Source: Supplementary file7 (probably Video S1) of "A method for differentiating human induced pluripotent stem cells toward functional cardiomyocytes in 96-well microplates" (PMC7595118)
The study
The authors adapt a small-molecule monolayer protocol (CHIR99021, then IWP2, in RPMI/B-27) to drive human embryonic stem cell lines (H1, H9) and induced pluripotent stem cell lines (Detroit 551-A, AG05836B-15) towards cardiomyocytes in 96-well plates, and test the cells produced.

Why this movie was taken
The text cites Video S1 when describing live cultures during differentiation, around days 7 to 10. The line and exact day of this file are not stated. The images are greyscale and appear to be transmitted light, with no fluorescent marker mentioned; the paper's still pictures of cultures were taken on an inverted light microscope. The view is not the same at the start and end of the file. No labels, clock or scale bar are visible in the first and last frames; frame interval and scale are not given. Many frames are repeats (about 367 distinct of 1526).

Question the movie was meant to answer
Do the differentiating cells in the well move, and if so, where and in what pattern?

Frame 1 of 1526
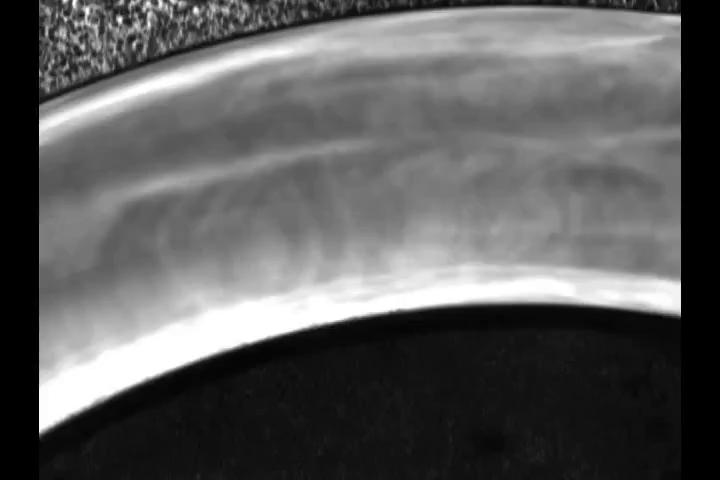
The system is a culture of human pluripotent stem cells being steered towards heart muscle in a 96-well plate. In this protocol, CHIR99021 inhibits GSK3, so β-catenin builds up and Wnt signalling pushes the cells towards mesoderm; IWP2 then blocks Wnt ligand secretion, which favours cardiac fate. In a similar CHIR-then-Wnt-inhibitor protocol, beating clusters appeared from about day 8 or 9 [PMC7140528]. Pacemaker-like cells depolarise, current spreads through gap junctions, and calcium released inside each cell drives actin and myosin to shorten. The movie asks whether such contraction occurs here, and whether it stays in isolated patches or sweeps through coupled tissue.

No cells can be recognised yet. The smooth, bright-rimmed band is probably the moulded wall of the well, and the speckled corner beyond its outer edge is probably textured plastic between wells. The differentiating sheet should lie inside the curve, where the wall's shadow hides it. Without a marker, cardiac identity cannot be read here, and one still frame cannot show beating. Repeated, local deformation that relaxes back would be the telling sign; a shift of the whole view would not.

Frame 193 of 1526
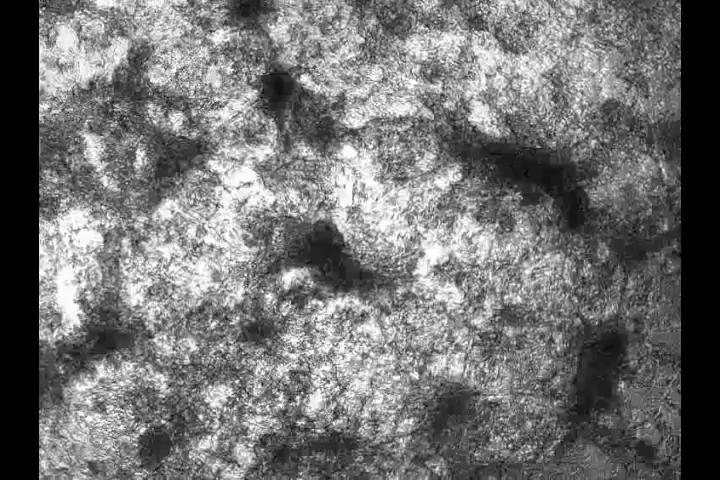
The differentiating cells are beating. Once the view moves off the well edge and settles, by about frame 97, the tissue beside the long curved ridge, toward the edge of the field, jerks and springs back around frames 115, 145 and 174. Each excursion reaches about 1% of the field's width, while clumps on the opposite side barely move. A moving plate would carry everything alike, so this is local contraction: coupled cells, very probably cardiomyocytes, shorten and drag the attached sheet, which recoils. The ridge itself is pulled a few frames after the patch beside it, so the shortening spreads rather than happening everywhere at once.

The tissue is crowded and uneven, probably several cells deep in places. Its dark clumps and elongated ridges probably block or scatter more light because cells have piled up there, although clumped dead cells could also look dark. The beat is strongest in the finely grained layer beside a ridge, so thickness alone does not mark the contracting cells. The earlier large displacement was the field moving, not contraction.

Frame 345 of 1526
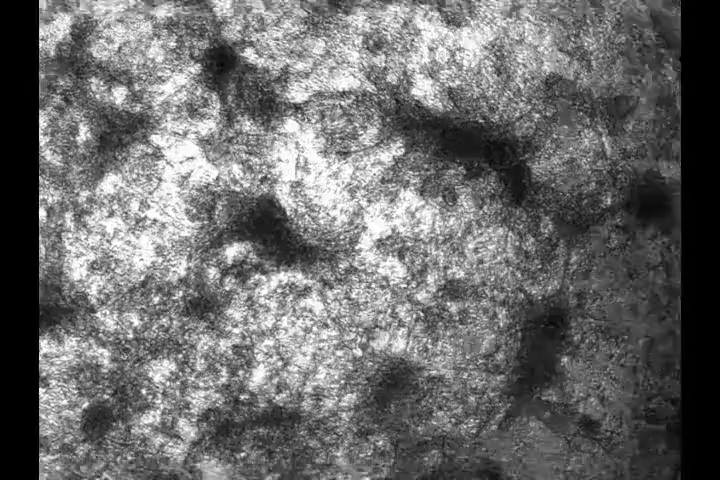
The tissue keeps beating, with shortenings around frames 202, 233, 262, 290 and 316, so one follows another about every 29 frames. Each time the layer beside the long curved ridge jerks by about 1% of the field's width, overshoots slightly and returns to the same place, as an attached sheet should after active shortening. Peak shortening comes first near the field edge and progressively later past the ridge, which fits a contraction wave passing through electrically coupled cells. Only about a quarter of the field deforms clearly; the clumps and ridges on the far side are almost still, so contractile cells are probably few there, or firmly held.

By frame 345 everything has moved together: ridges far apart shift by nearly the same distance in the same direction, with their shapes and spacing kept. That is the plate or view moving, unlike the local beats.

The stable layout suggests the clumps are held in a continuous, attached sheet, probably by cell-cell junctions and matrix. The shift also brings in another dense clump beside a duller area, where wall shadow may add to any difference in thickness.

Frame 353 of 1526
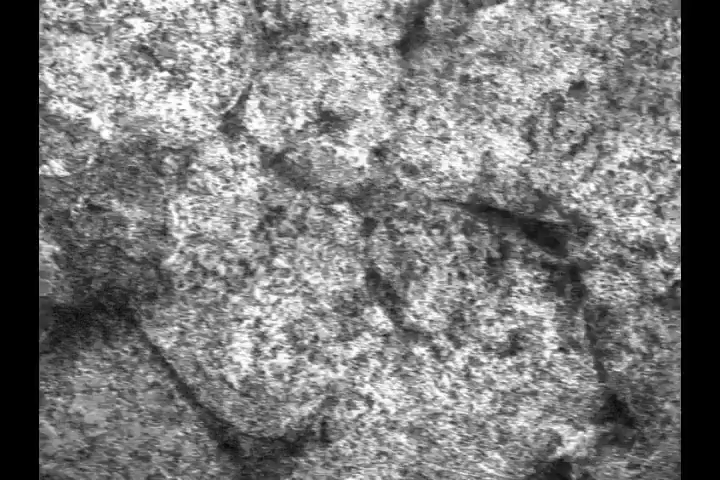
The cells now in view form a different stretch of tissue, probably in the neighbouring well, so the change since frame 345 is not remodelling or contraction. The view crosses a smooth, curved wall, with grained tissue emerging from the shadow on its inner side. This strengthens the reading of such bands as the well edge. It also suggests that the dullness at frame 345 was mostly wall shadow rather than flatter tissue.

This sheet is crowded too, but its cells gather into narrow, partly linked seams around broad, finely grained patches, with fewer compact clumps than before. In comparable monolayers, actomyosin tension passed through cell-cell junctions and matrix can draw cells into cords; these seams may have formed that way, or could be folds or borders between merged colonies. The wells may differ in line, day or seeding density. The tissue has been in view too briefly to judge whether it beats.

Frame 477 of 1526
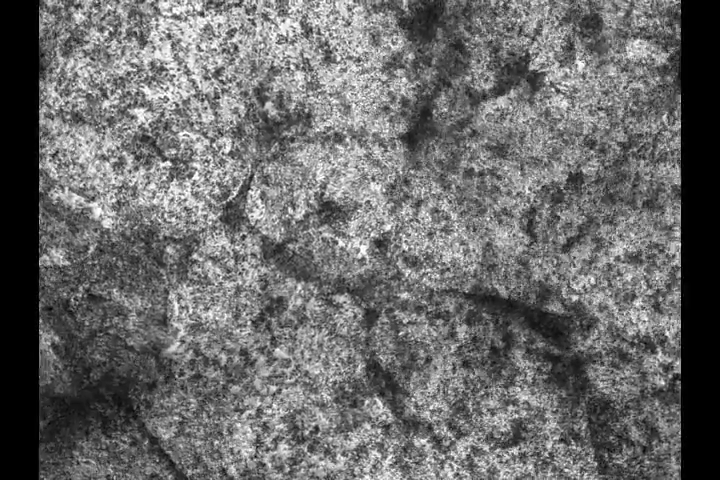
The cells in this well beat too, and the contraction travels. While the view rests on the clump-dotted part of the sheet around frames 364–376, the tissue there already moves locally. After the view returns and holds still, from about frame 415, the even layer beside the cords jerks around frames 430, 452 and 472, by about 1% of the field's width. The spindle-shaped ridge is pulled a few frames later, and the seam on the far side hardly moves. Peak shortening therefore passes from the even layer toward and across the cords about every 20 frames, as expected if depolarisation spreads through gap-junction-coupled cardiomyocytes.

The sideways excursion of the view is informative as well: beside the cords, the same sheet continues as a finer-grained, more even layer dotted with compact, rounded clumps. Cells therefore organise differently within one well, so the contrast at frame 353 need not mean a different line, day or seeding density. The cords are not the only beating tissue; here the even layer moves more than they do, so thickened strands are a poor guide to where the cardiomyocytes lie.

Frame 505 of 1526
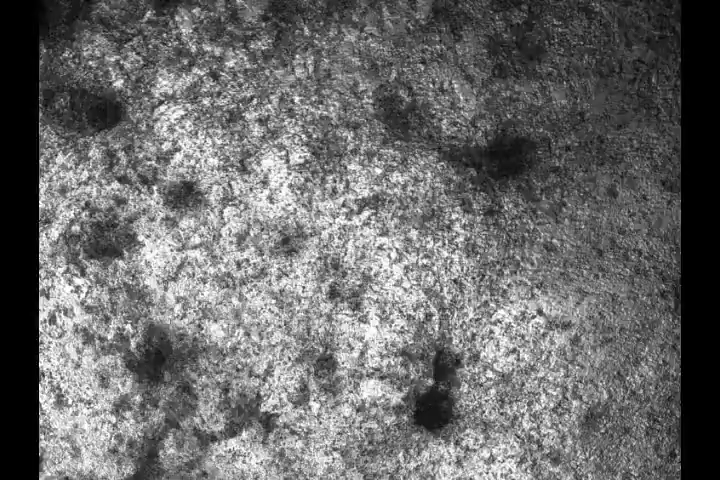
The sheet goes on beating as the view settles over a region dotted with compact clumps. Up to about frame 491 the branched cord and the darkest clump, with its smaller partner, move together and keep their spacing, so that displacement is the view travelling. This supports the reading that one well holds both arrangements, and that the clumps are anchored in the layer.

Once the view is still, from about frame 493, the parts no longer move alike. The darkest clump drifts one way, the rounded clumps on the far side move out and snap back around frame 505, and the even layer toward the shaded side begins a larger jerk at the same moment. Such opposed, unequal movements within one attached sheet come from cells shortening in one place while stretching their neighbours elsewhere. The changed grain at frame 505 is therefore partly real tissue movement.

The clumps are probably places where cells have piled up or rounded together. They are moved by the beat, but this short stretch, less than one cycle, cannot tell whether they contract or are only pulled.

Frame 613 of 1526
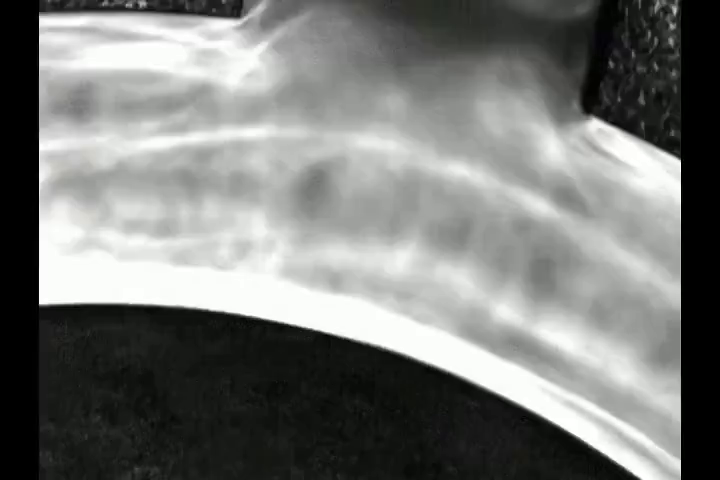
The tissue beats rhythmically until the view leaves it. From frame 505 to about 601 it shortens about five times, roughly every 20 frames. The darkest clump and its partner swing by about 1% of the field's width and the layer toward the shaded side by rather more, always returning. The extended clump and the rounded ones swing as well, but not together. Shortening starts on the shaded, probably wall-ward side, passes the paired clump and reaches the rounded clumps last, taking about a whole beat cycle to cross the field. This wave fits cardiomyocytes coupled by gap junctions. In cardiomyocyte sheets on plastic, neighbours that shorten unequally stretch one another [PMC9299844], so some of each clump's motion is probably passive.

By frame 613 the microscope has moved to a well wall, with a plastic bridge probably joining it to the next well, so the abrupt change is not cellular. No cells can be recognised in the dark space inside the curve, where wall shadow may hide any that are there. The specks outside the wall are probably textured plastic between wells.

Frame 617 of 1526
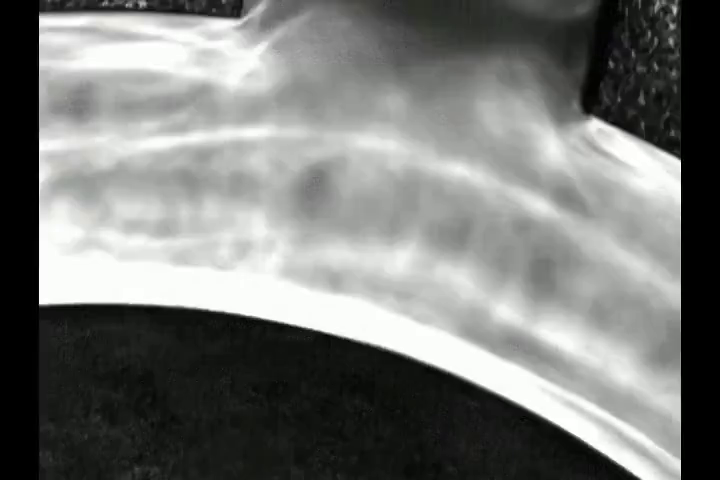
The differentiating cells cannot be followed over this brief interval, because the view rests on the well wall and no tissue can be recognised in the dark space inside its curve. Nothing visibly changes. The rim, the bridge and the blurred dark patches within the band keep their places.

Those patches are probably shading in moulded plastic rather than cells or nuclei. This stillness says nothing for or against beating in this well. Nor is it a fair baseline for the tissue's movement, since it probably rests on repeated copies of one picture rather than on independent views.

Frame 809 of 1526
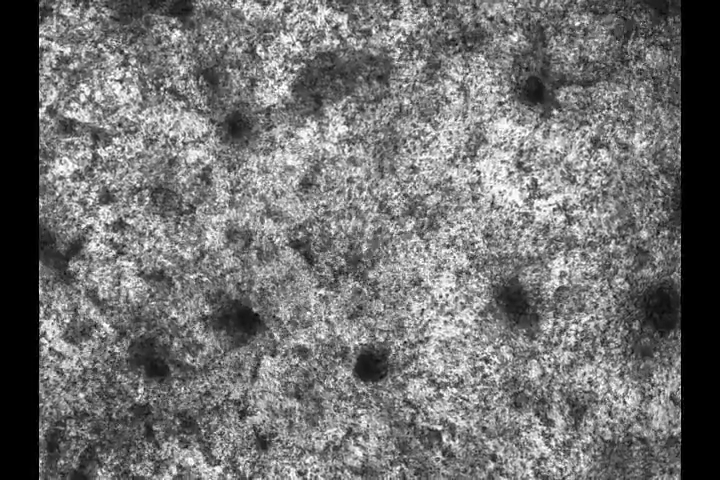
The differentiating cells come back into view as a continuous, crowded layer studded with dark mounds, probably in another well, and this layer beats too. Tissue is visible in the wall's shadow from about frame 619, already moving locally. The shared drift of distant mounds between about frames 650 and 694 is the view moving. After that, the sheet shortens about every 20 frames, some six times by frame 809. The beat passes from one side to the other: a mound of the lower pair is pulled around frames 706, 727 and 748, the rounder mound about three frames later, and the mounds beyond it roughly nine to twelve frames after the first. Nearly the whole layer takes part, so contraction here is a wave through connected tissue, very probably coupled cardiomyocytes.

Cells have gathered into isolated foci rather than the linked cords seen at frame 353. Several mounds have a dense core grading into a paler skirt, as expected if cells pile up and remain joined to the sheet. The mounds move with the wave, but since the layer between them moves as well, they are not the only contractile cells and may include passive or dying ones.

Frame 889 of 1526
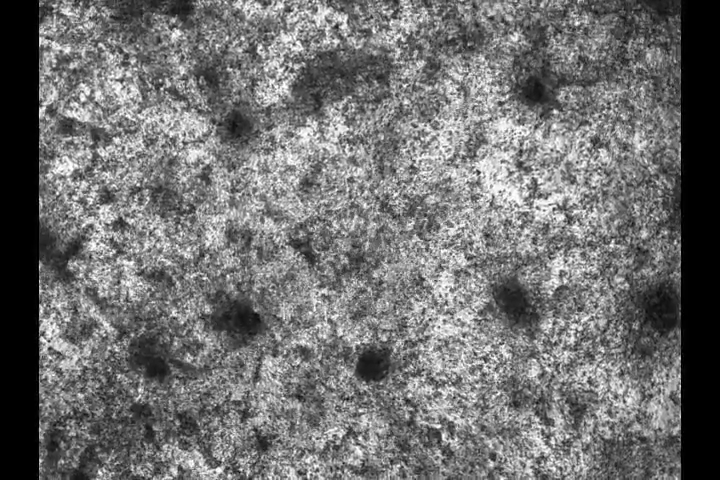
The differentiating layer keeps its pattern of mounds and keeps beating at the same pace, about every 20 frames. One of the lower paired-looking mounds is pulled and released around frames 822, 840, 859 and 883. The rounder mound swings about half a percent of the field's width, and the mounds beyond it follow roughly eight to fifteen frames after the pair. Their offsets look irregular when only scattered moments are compared, because each mound is caught at a different phase of its cycle; followed in order, they repeat. The order of movement is the same as before, so the wave is entering from the same side, as it would from a fixed pacemaker site or a stable circulating wave outside the view.

The mounds return to the same places after every beat. This supports their being anchored in the sheet by cell-cell junctions and matrix, and argues against rapid remodelling. The faint streak that looks clearer beside one of the paired-looking mounds is no evidence of a new cell process, since the fine grain around it shifts with each contraction. Whether the mounds contract or are carried stays open.

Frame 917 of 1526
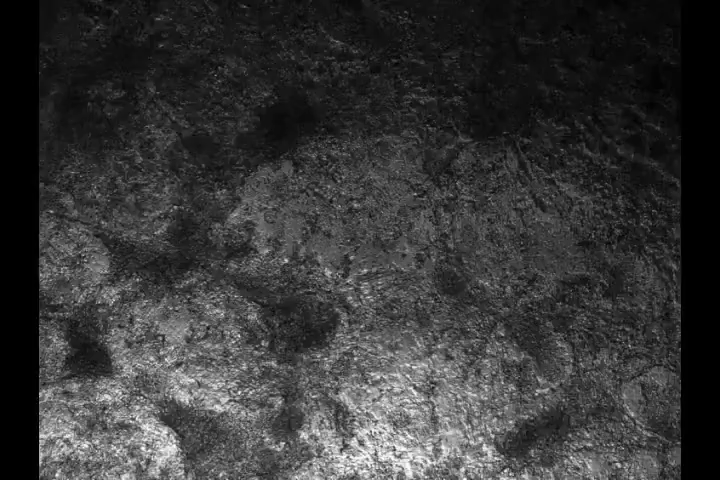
The differentiating cells now in view form a different sheet, almost certainly in another well, since the view crosses two curved walls after frame 889. The change from separate mounds is therefore not remodelling. Here, thickened seams and irregular clumps partly enclose broad, rounded patches of thinner-looking tissue, more like the cords at frame 353. The gradual dimming toward one side is probably wall shadow, so it says little about tissue thickness there.

Fine creases fan out in the layer near that shadow. They could be cells aligned, or the sheet wrinkled, by actomyosin tension pulling through junctions and matrix; the patches might be spread colonies whose borders have piled up where they meet. Both are guesses, and folds or partial detachment would look similar.

This tissue is probably contracting as well. Between about frames 904 and 913 the paler layer beside the central clump shifts by nearly half a percent of the field's width while other parts hold almost still, which a moving plate would not do. The stretch is shorter than one beat cycle elsewhere in the movie and the light is poor, so rhythm cannot be judged yet.

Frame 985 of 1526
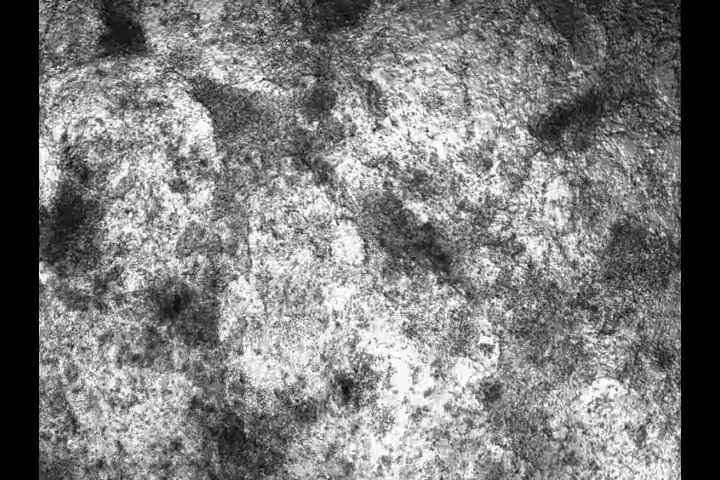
The differentiating cells in this sheet are contracting. The view moves off the shaded margin toward the well interior after about frame 931, carrying the square clump, the triangular thickening and the oblique ridge together. Once it is steady, from about frame 958, separate parts of the layer move in different directions and at different moments, by up to about half a percent of the field's width. Those displaced around frame 965 have relaxed and are moving again by about frame 985. Coupled cardiomyocytes shortening in turn, and pulling on a sheet fixed to the well, would do this.

The glare that peaks around frames 940 to 951 is exposure, not thinning: the pale tissue regains its grain as the glare fades, while the clumps stay dark throughout. That supports real cell piling there.

Farther in, cells form a patchwork of spindle-shaped ridges, broad thickenings and a mound with a dense core and paler skirt, like those at frame 809. Linked seams and isolated mounds therefore coexist in one well, probably reflecting local differences in cell density or tension. The beat moves the layer between them too, so thickness alone does not identify cardiomyocytes.

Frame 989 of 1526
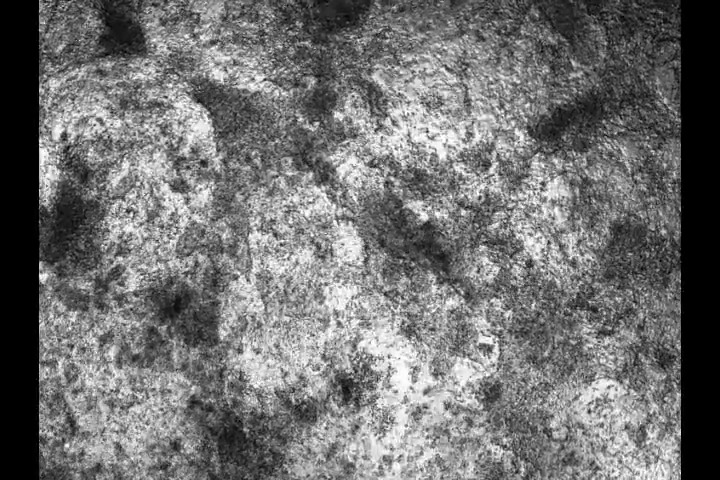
The tissue is caught mid-beat over this very brief interval. The fine grain looks rearranged across much of the sheet because the layer really shifts, by up to about a third of a percent of the field's width. The oblique ridge near the shaded margin is carried further along its swing, while a soft mound across the field has begun to return. The spindle-shaped ridge moves only slightly and in between, so it looks like a fixed landmark.

Unequal, opposed movements within a few frames fit a contraction passing through the sheet: cells on one side are still shortening while those on the other already relax, and the tissue between is pulled both ways. Video compression adds some graininess, but it would not displace whole neighbouring regions together. The fine line trailing from the ridge's tip is probably a crease or a row of aligned cells under tension. The interval is far shorter than one beat, so it shows part of a cycle and not its rhythm.

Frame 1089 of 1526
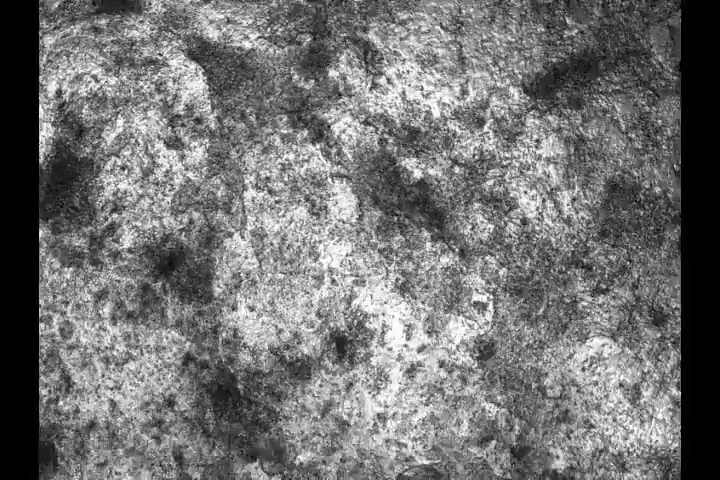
The cells beat steadily through this longer stretch, about every 21 frames, with the main excursions around frames 1009, 1028, 1049 and 1066. The oblique ridge and a soft mound on the far side swing by nearly half a percent of the field's width, the dense-cored mound somewhat less, and the spindle-shaped ridge hardly at all, perhaps because it is pulled from both sides or holds on firmly. The parts do not peak together. In one half of the field, shortening moves outward from the middle, past the dense-cored mound, taking more than half a cycle. This fits conduction through coupled cardiomyocytes, slowed or steered by uneven tissue.

On rigid plastic, cardiomyocyte sheets often show uneven, multiphasic local movement even when their action potentials match [PMC9299844], so a still ridge need not be electrically silent.

By frame 1089, landmarks on opposite sides of the field have shifted by nearly the same distance in the same direction, so that displacement is the view moving. The cells keep their arrangement through it, which fits ridges and mounds anchored in the layer.

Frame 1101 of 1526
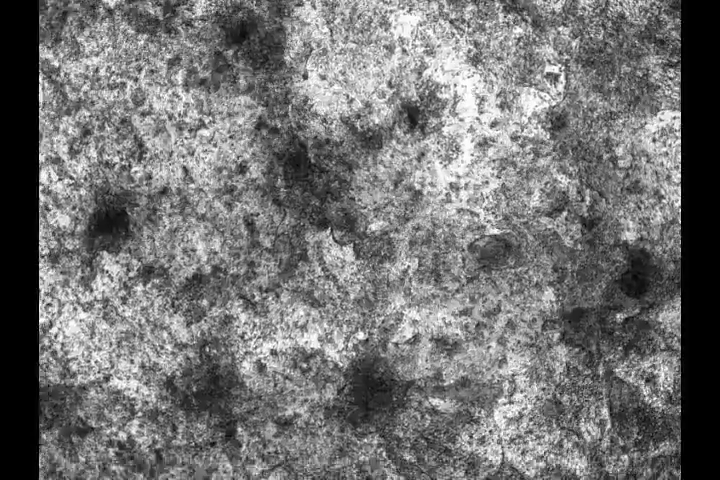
Any beat of the tissue is masked here, because the view travels across the same attached sheet. Nothing moves up to frame 1093, a stretch of repeated pictures. After that the dense mound, the small dark focus and the angular bright fleck all shift by nearly the same distance in the same direction, and they are still drifting together at frame 1101. A beat would change the spacing between them, but it cannot be separated from such fast motion.

Farther along, the cells form fewer spindle-shaped ridges and more separate, soft-edged mounds scattered through a finely grained layer. This extends the earlier finding that ridges and mounds coexist in one well, probably through local differences in piling or tension.

An oval, thin-rimmed structure travels with the sheet, so it is probably attached. It may be a small fluid-filled cyst, as non-cardiac epithelium can form in such cultures, but a blister or fold would look similar. The curved crease bordering a nearby thickening could likewise be a lifted edge under tension.

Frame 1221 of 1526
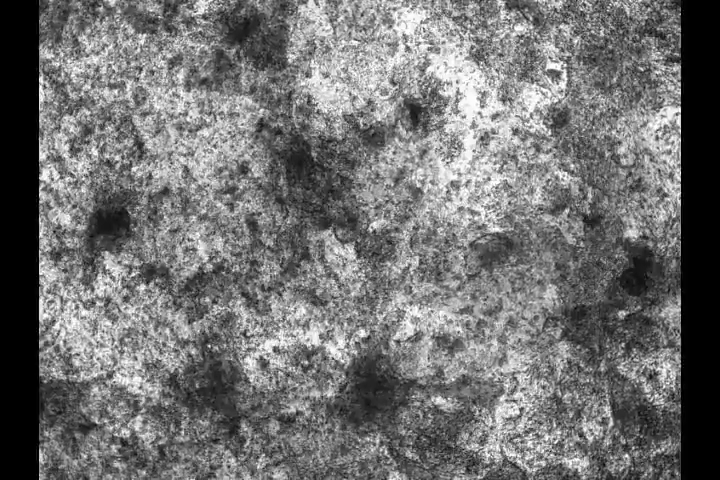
The tissue beats as one attached sheet, about every 22 frames, with the square-cored mound pulled diagonally around frames 1128, 1147, 1172, 1192 and 1214. It moves by nearly 1% of the field's width and returns each time, while the small dark focus near the pale patch hardly moves and the dense mound on the opposite side moves only slightly. Shortening begins near the mound at the field edge beside the pale patch, sweeps past the square-cored mound and reaches the tissue beyond it last. A strong, local and repeated pull of this kind very probably comes from coupled cardiomyocytes in the layer and perhaps in the mound itself. The spacing between beats is close to that at frames 989–1072 in the same well, as expected if one rhythm drives both regions.

The oval structure keeps its upper arc throughout, while its lower edge fades and returns as the surrounding grain shifts. It neither empties nor changes lastingly, so nothing here shows a cyst draining; a fold or raised lip of the sheet remains as likely.

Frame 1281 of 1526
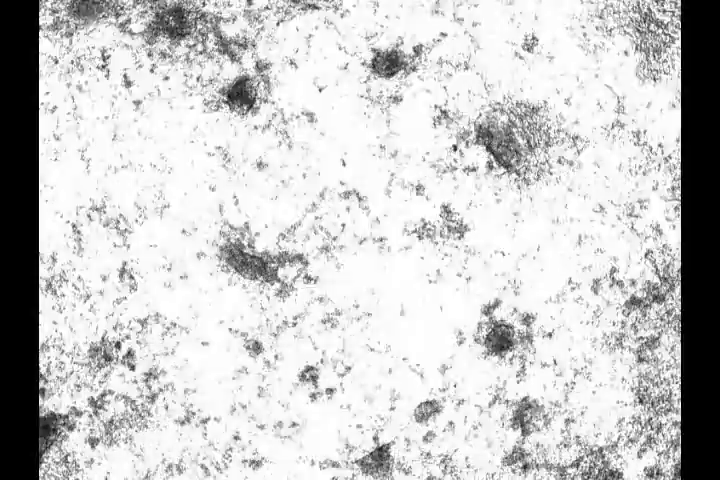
The differentiating cells now belong to another sheet, almost certainly in a different well, since the view crosses a wall around frame 1231. The sheet is probably beating: from frame 1249 to 1264, with the view still, the tissue near the narrow slit-like fold moves by about half a percent of the field's width and returns, while the dark ridge junction and the pale loop beside it stay almost fixed. Movement this local is contraction or its pull, not the plate, but the stretch is shorter than a beat cycle elsewhere, so it gives no rhythm.

This sheet has a sharp, curved step from dense, creased tissue to a much paler area, with a thin-rimmed lobe beside it. Cell-generated tension may have pulled a thick layer back, leaving thinner tissue, although a colony border or the edge of the wall's shadow could look similar.

As the view moves inward, the pale area proves to carry compact, separate mounds, several with ragged skirts, so it is not bare. By frame 1281 the blank background between them is largely overexposed, as around frames 940 to 951, so it does not show cell loss.

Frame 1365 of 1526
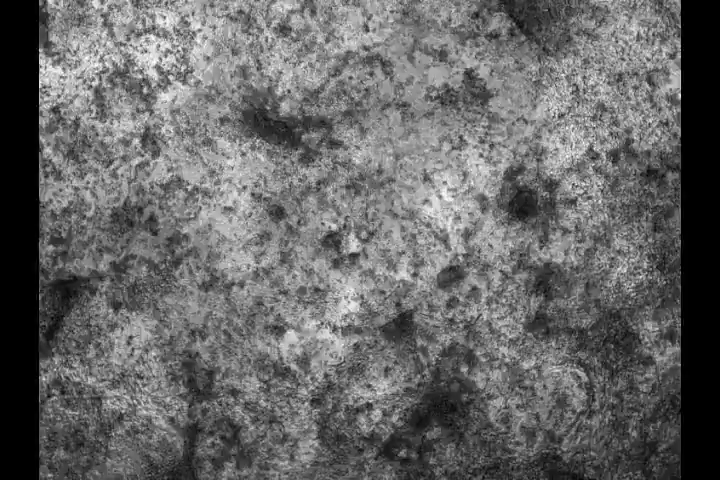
The differentiating cells form a largely continuous layer between the mounds, and this layer beats. From frame 1312 to 1363, with the view steady, the round-cored mound jerks toward and away from its neighbours by about 1% of the field's width, most clearly around frames 1312, 1324, 1342 and 1360; the elongated mound moves too, while the small ragged clump stays almost fixed. The jerks are unevenly spaced. An irregular rhythm is possible, but uneven or skipped frames in the file could do the same, so no rate can be given here.

As exposure falls, mainly between frames 1309 and 1323, fine grain reappears across the background that looked blank, so that blankness was glare rather than lost cells. A few smooth patches remain, where cells may be thinner or absent, although compression could also erase faint detail.

By frame 1365 the mounds still in view have moved together by nearly the same distance, so the view has shifted. The large mound ends sharply on one side but grades into the layer on the other, perhaps a lip of tissue folded by cell tension. The shift also brings in a broad thickening near fine curved creases.

